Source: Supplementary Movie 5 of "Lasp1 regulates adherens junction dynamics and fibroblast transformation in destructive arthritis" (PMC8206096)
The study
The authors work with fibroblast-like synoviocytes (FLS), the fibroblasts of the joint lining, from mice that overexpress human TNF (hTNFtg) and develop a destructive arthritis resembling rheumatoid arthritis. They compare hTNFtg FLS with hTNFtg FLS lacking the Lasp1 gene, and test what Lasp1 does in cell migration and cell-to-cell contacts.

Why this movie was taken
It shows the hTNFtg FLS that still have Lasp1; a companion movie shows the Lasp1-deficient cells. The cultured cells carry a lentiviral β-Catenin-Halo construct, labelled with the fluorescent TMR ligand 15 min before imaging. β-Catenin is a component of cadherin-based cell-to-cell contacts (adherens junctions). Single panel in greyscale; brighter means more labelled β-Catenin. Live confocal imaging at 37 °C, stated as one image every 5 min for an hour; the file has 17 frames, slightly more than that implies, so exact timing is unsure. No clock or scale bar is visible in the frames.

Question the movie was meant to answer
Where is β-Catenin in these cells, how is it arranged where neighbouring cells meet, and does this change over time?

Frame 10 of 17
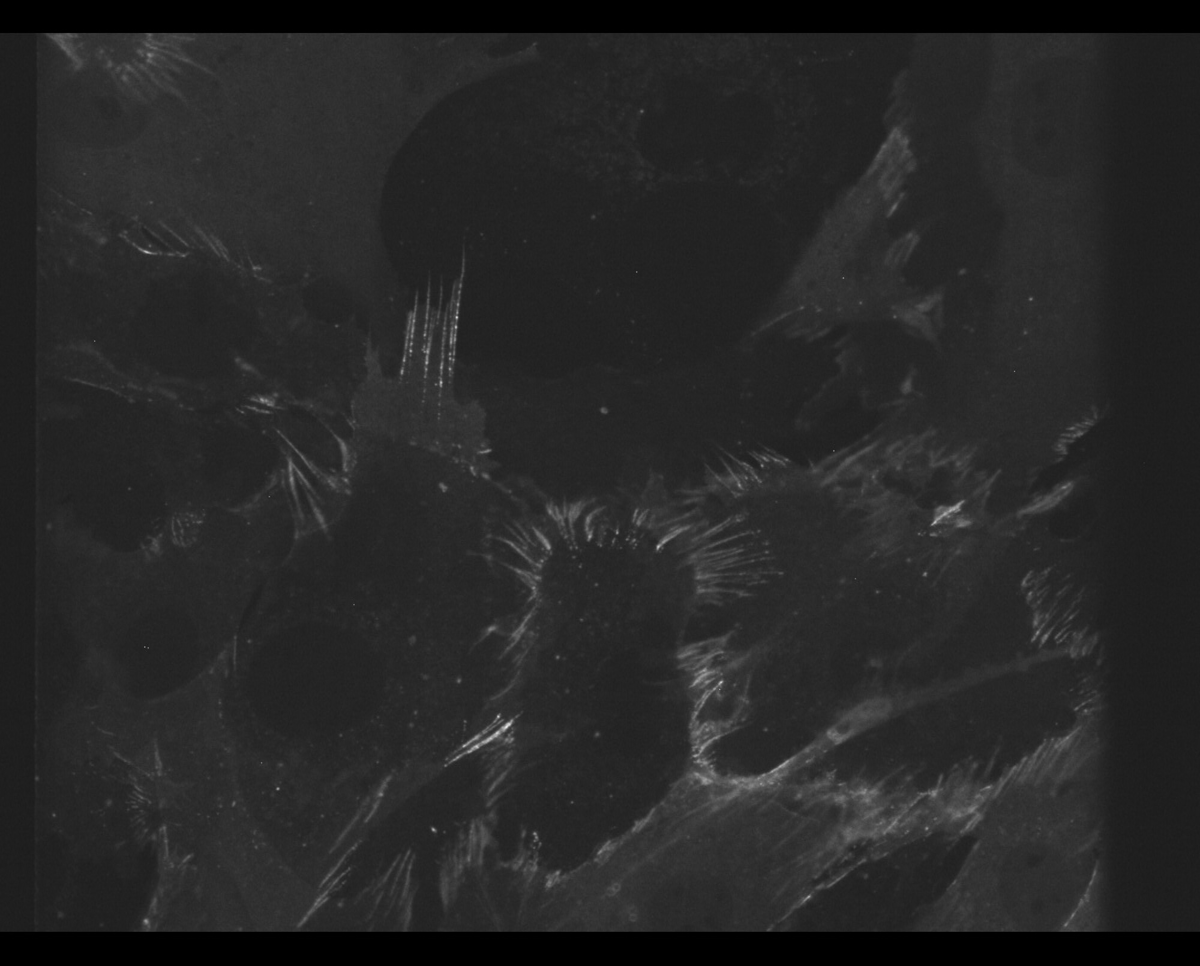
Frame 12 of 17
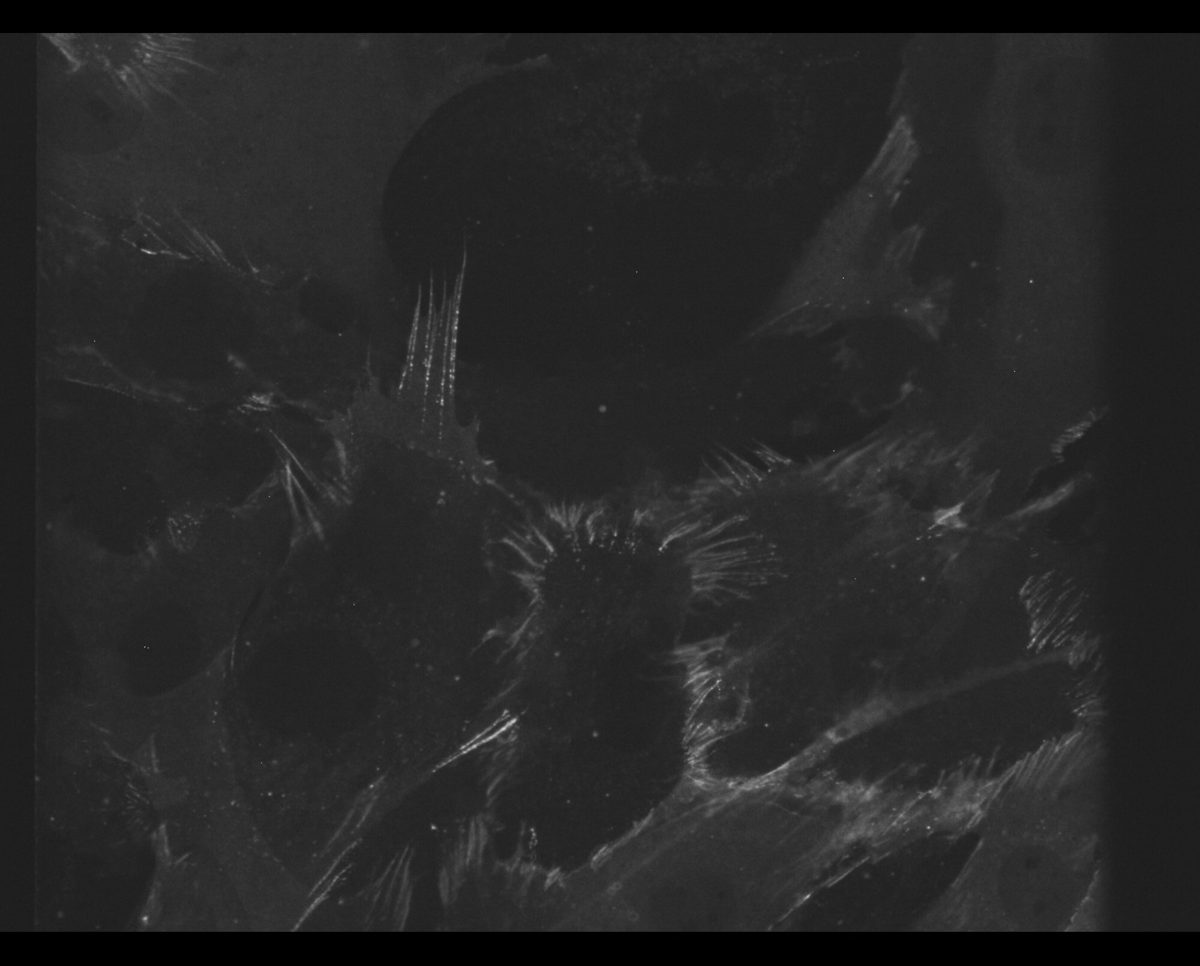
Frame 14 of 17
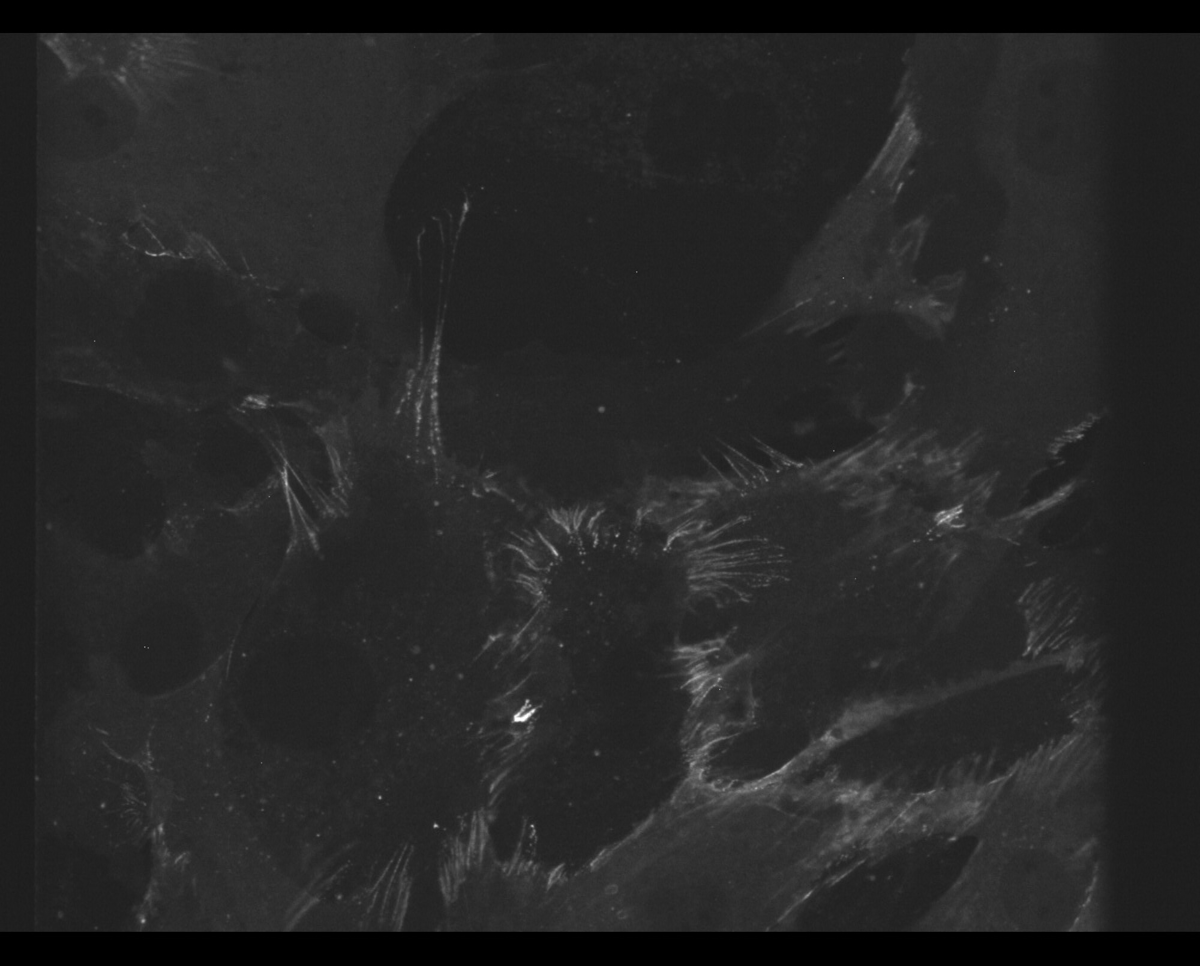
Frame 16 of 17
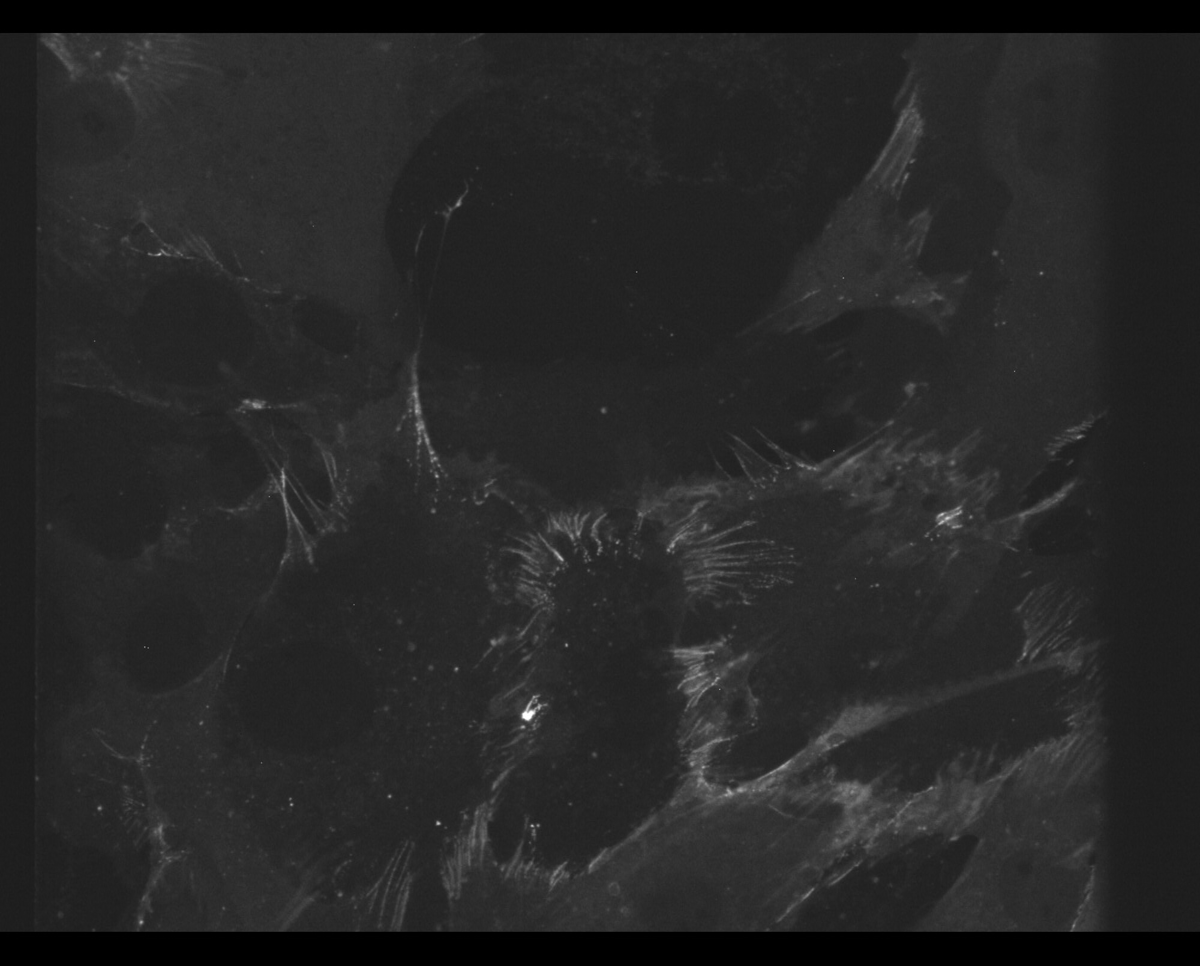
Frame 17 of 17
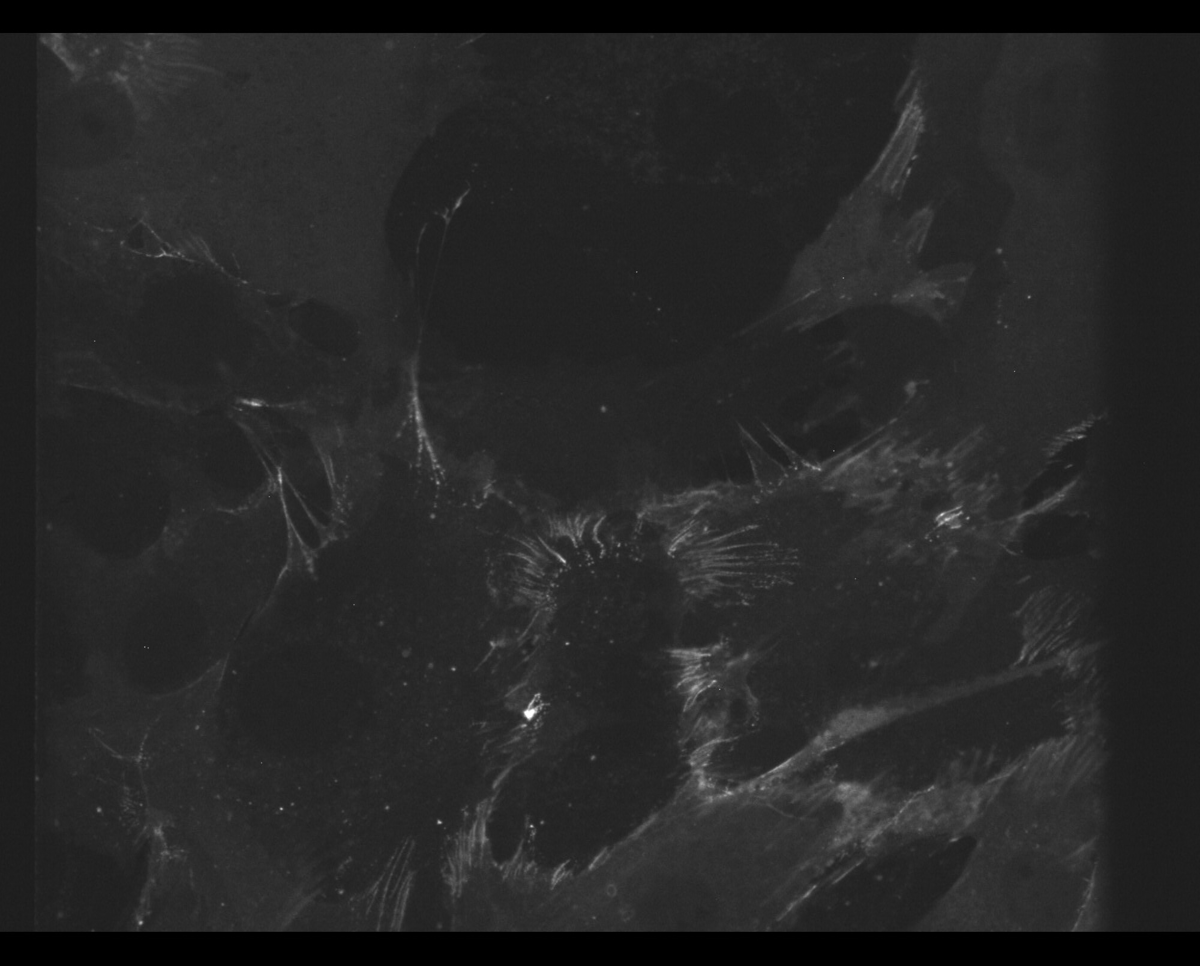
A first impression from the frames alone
Widely separated contacts of one cell reorganise within the same interval. Frames show that the flank streaks collapse, the long streaks along the lower-left process vanish, and the streaks on the dark cell's border bunch and shift, all between frames 13 and 14. Most junctions of other cells, including the right-hand fan, keep their layout. The same contacts changed only gradually over the preceding frames. It is established that cadherin junctions coupled to actomyosin transmit force across a cell. I infer that one failed anchor, or a cell-wide contraction, redistributed load to the cell's other contacts within one interval. Coincidence within a roughly five-minute step is possible, and the order of events is unresolved.

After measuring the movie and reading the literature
Two distant cell contacts fail together, once
In one movie of arthritic joint-lining fibroblasts, two sets of cell contacts far apart on what looks like one cell came apart within the same recording step after both had begun sliding faster; whether one failure caused the other was not tested.

The causal half of this finding cannot be tested here: there is no actin, myosin or membrane label, about five minutes per step, no cutting experiment, and only one event in one cell. What can be checked is the event, and it is real.

The fibroblast left of the central cell appears to hold its neighbours through four beta-catenin contacts: a bundle along its lower-right edge ending on the central cell's flank, a sheaf at its top reaching onto a large dark cell, a triangular contact at its upper left, and a fan on the central cell's upper left. Between frames 13 and 14 two of the four give way. The bundle collapses into a bright clump; the sheaf converges and leaves curled threads. There is no drift or repeated frame, and the visible focus changes fall at other steps. Only these two places, about 400 pixels apart, lose a cluster of matching blocks in the whole movie, both at 13->14, with the sheaf still rearranging at 14->15.

Two corrections to the first reader: flank and process streaks are one bundle, so there are two failing sites; and both sped up beforehand, the sheaf from 3.6 to 10.1 px per frame over five steps and the bundle one step before it failed.

The third contact sped up at the failure step and stayed fast, a rise that none of 110 comparison region-steps reached, though one came within rounding and seven matched its relative size. The cell's nucleus made its largest move then. Against a single cell-wide event, the fourth contact did not jump, and other nuclei show comparable jumps at other steps.

I favour, as inference, a retraction of the cell that loaded both contacts until they failed. A cascade from bundle to sheaf is possible, but the sheaf was accelerating first; coincidence remains open at about 1 in 16, post hoc. Ownership of the contacts rests on grey-level edges.

It did not repeat in three other movies opened, but none is a fair control: the Lasp1-deficient beta-catenin movie changes too much per step. Nothing follows about Lasp1, arthritis or fibroblasts in general.

The paper calls these contacts highly dynamic but does not report the event. Its Fig. 4d stills keep the bundle intact and crop out the sheaf; Source Data passages found hold no measurements from this movie. Tension build-up with synchronous release between two colliding cells is known, as is rapid remodelling of junctions at stress-fibre ends. What is left is a single example of two distant contacts failing together.

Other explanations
1. Cascade: bundle slips at 12->13, sheaf fails at 13->14, completing at 14->15 (about 20%). For: that order, and the third contact speeding up afterwards. Against: sheaf already accelerating from about frame 9. Can coexist with retraction.
2. Independent failures that coincide (about 20%). For: one event; two abrupt events share one of 16 steps by chance about 1 in 16, post hoc; other nuclei also jump; the fourth contact is unmoved. Against: shared pre-acceleration and the triangle's sustained rise.
3. The contacts belong to different cells, or the dark cell pulls the sheaf (about 7%). No membrane marker to exclude it. Against: grey-level edges and the left nucleus's motion.
4. Artefact: drift, focus, splice or longer gap (under 3%). Against: zero shift, ordinary motion elsewhere, remnants persisting through frame 17. Phototoxic or overexpression-driven contraction as trigger cannot be excluded.

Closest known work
PMC4398973 (opened, keyword passages), nearest: Drosophila hemocytes couple actin networks through an intercellular adhesion, build lamellar tension, then retract suddenly and synchronously; it cites sudden lamellar recoil in chick heart fibroblasts. Same: contact loading then abrupt release. Differs: synchrony between two partners at one contact. Left as new: two distant contacts ascribed to one fibroblast failing in one interval (n = 1). PMC2845098 (opened, keyword passages): discontinuous adherens junctions at stress-fibre ends in endothelium, some fibres crossing the cell, junctions appearing or vanishing within minutes as borders retract; no simultaneous distant failure in the passages read. PMC4947187 (abstract only): focal adherens junctions move under unbalanced actomyosin pulling. PMC5988567 (abstract only): adhesive forces redistribute in neural crest collisions. Nine searches made; no exact match, but only open papers' titles and abstracts are covered.

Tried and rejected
Drift, repeated frames and whole-field change as causes: rejected. Longer gap at 13->14: rejected, 10 comparison regions moved 0.71-1.46 times their own baseline. Threshold nuclear segmentation: noisy, replaced by template matching. Unmatched-block detector in Movie 6: unusable. Flank and process as two sites: rejected. 'Only gradual before': rejected. Nuclear jump as a unique signature: rejected, other nuclei make comparable jumps. Whole-cell response at every contact: rejected, the upper fan did not jump.

